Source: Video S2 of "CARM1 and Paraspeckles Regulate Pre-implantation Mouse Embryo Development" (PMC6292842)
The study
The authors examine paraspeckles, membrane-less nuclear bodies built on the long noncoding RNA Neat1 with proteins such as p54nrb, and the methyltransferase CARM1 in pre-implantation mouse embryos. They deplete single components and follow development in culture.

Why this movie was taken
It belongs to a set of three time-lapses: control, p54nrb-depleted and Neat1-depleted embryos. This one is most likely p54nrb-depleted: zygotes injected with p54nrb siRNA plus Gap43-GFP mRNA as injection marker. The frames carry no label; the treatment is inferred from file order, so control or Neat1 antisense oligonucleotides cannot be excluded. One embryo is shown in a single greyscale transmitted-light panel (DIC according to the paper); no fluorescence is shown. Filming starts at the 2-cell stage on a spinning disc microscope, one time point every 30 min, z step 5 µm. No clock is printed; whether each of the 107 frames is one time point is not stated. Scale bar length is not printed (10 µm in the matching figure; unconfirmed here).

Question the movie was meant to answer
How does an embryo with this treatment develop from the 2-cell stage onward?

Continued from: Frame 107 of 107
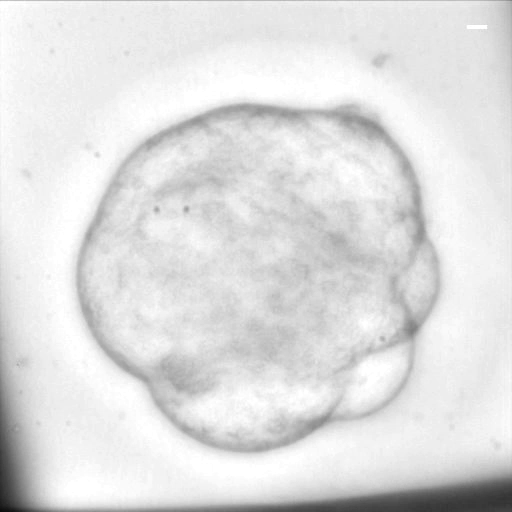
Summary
A mouse embryo divides its cytoplasm among blastomeres without growing. The cells then adhere and compact, and later outer cells pump fluid into a cavity. Times assume one frame per time point.

This embryo stayed at the 2-cell stage for the first 17 hours, during which a polar body collapsed (frame 32). Its blastomeres cleaved about an hour apart (frames 36 and 38), and the four daughters then turned and slid as a loose cluster for about 18.5 hours. The third round began near 37 hours (frame 75), when one rounded cell probably divided, followed by rapid rearrangement. By about 41 hours (frame 83) clefts flattened and borders faded, probably because adhesion and cortical tension were compacting the embryo. One large cell bulged out and probably divided near 44 to 45 hours (frames 89 to 91), perhaps a late finish to the third round. Several smaller cells rounded up near 51 to 52 hours (frames 102 to 106), probably for the fourth, then largely resettled. A clear lobe at frame 103 was most likely one of these bulging cells, not a cavity. At about 53 hours the embryo was an unevenly compacted morula. Paraspeckles, CARM1 activity and cell fate are not visible.

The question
The embryo completes its second cleavage (frames 36 and 38), enters the third (frames 75 to 77), compacts (frames 83 to 92), probably begins the fourth and ends without an established cavity. Whatever the treatment, early cleavage and compaction were not blocked here.

The other two films of the set allow a comparison, with their treatments also inferred from file order. The probable control reached 4 cells by frame 23, began its third round at frame 50 and its fourth at about frame 76, and had a growing blastocyst cavity from about frame 103. This embryo ran about 7.5 hours behind at 4 cells and about 12.5 hours behind at the third round. The first lag could partly reflect a younger start; the added 5 hours arose during the 4-cell stage. The probable Neat1-depleted embryo also spent long at 4 cells (about 17.5 hours) and ended without a clear cavity. This fits slowed development after loss of a paraspeckle component. With one embryo per film, inferred treatments and no confirmed knockdown, it does not prove it, and filming stops too early to separate late cavitation from arrest.

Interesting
1. The 4-cell stage lasts about 18.5 hours, against about 13.5 in the probable control. Slow S or G2 phase, a checkpoint, or embryo-to-embryo variation could cause this. I am fairly sure of the difference and unsure of the cause. Cell-cycle reporters in many matched embryos, plus siRNA-resistant p54nrb rescue, would test it.

2. The third round may be very uneven. A cell nearly as wide as a 4-cell blastomere bulges at frame 89 and seems divided by frame 91, about 8 hours after the first; fertilized mouse embryos usually take about 1.7 hours from 5 to 8 cells (PMC3329427), and the probable control's divisions clustered within about an hour. I am moderately sure of the cell's size and less sure that it had not divided before. H2B imaging in full stacks would settle it.

3. Compaction is reversible: cells bulge out at frames 89 and 105 and mostly flatten by frames 92 and 107. Dividing blastomeres are known to bulge from compacted embryos (PMC2781390), and the probable control did so too, so mitosis explains this better than weak adhesion. Two small clear lobes remain outside the cluster at frame 107; they could be new daughters, blebs or excluded cells. My confidence about them is low. Longer filming with membrane, nuclear and cell-death markers would show whether they hold nuclei, rejoin or die.

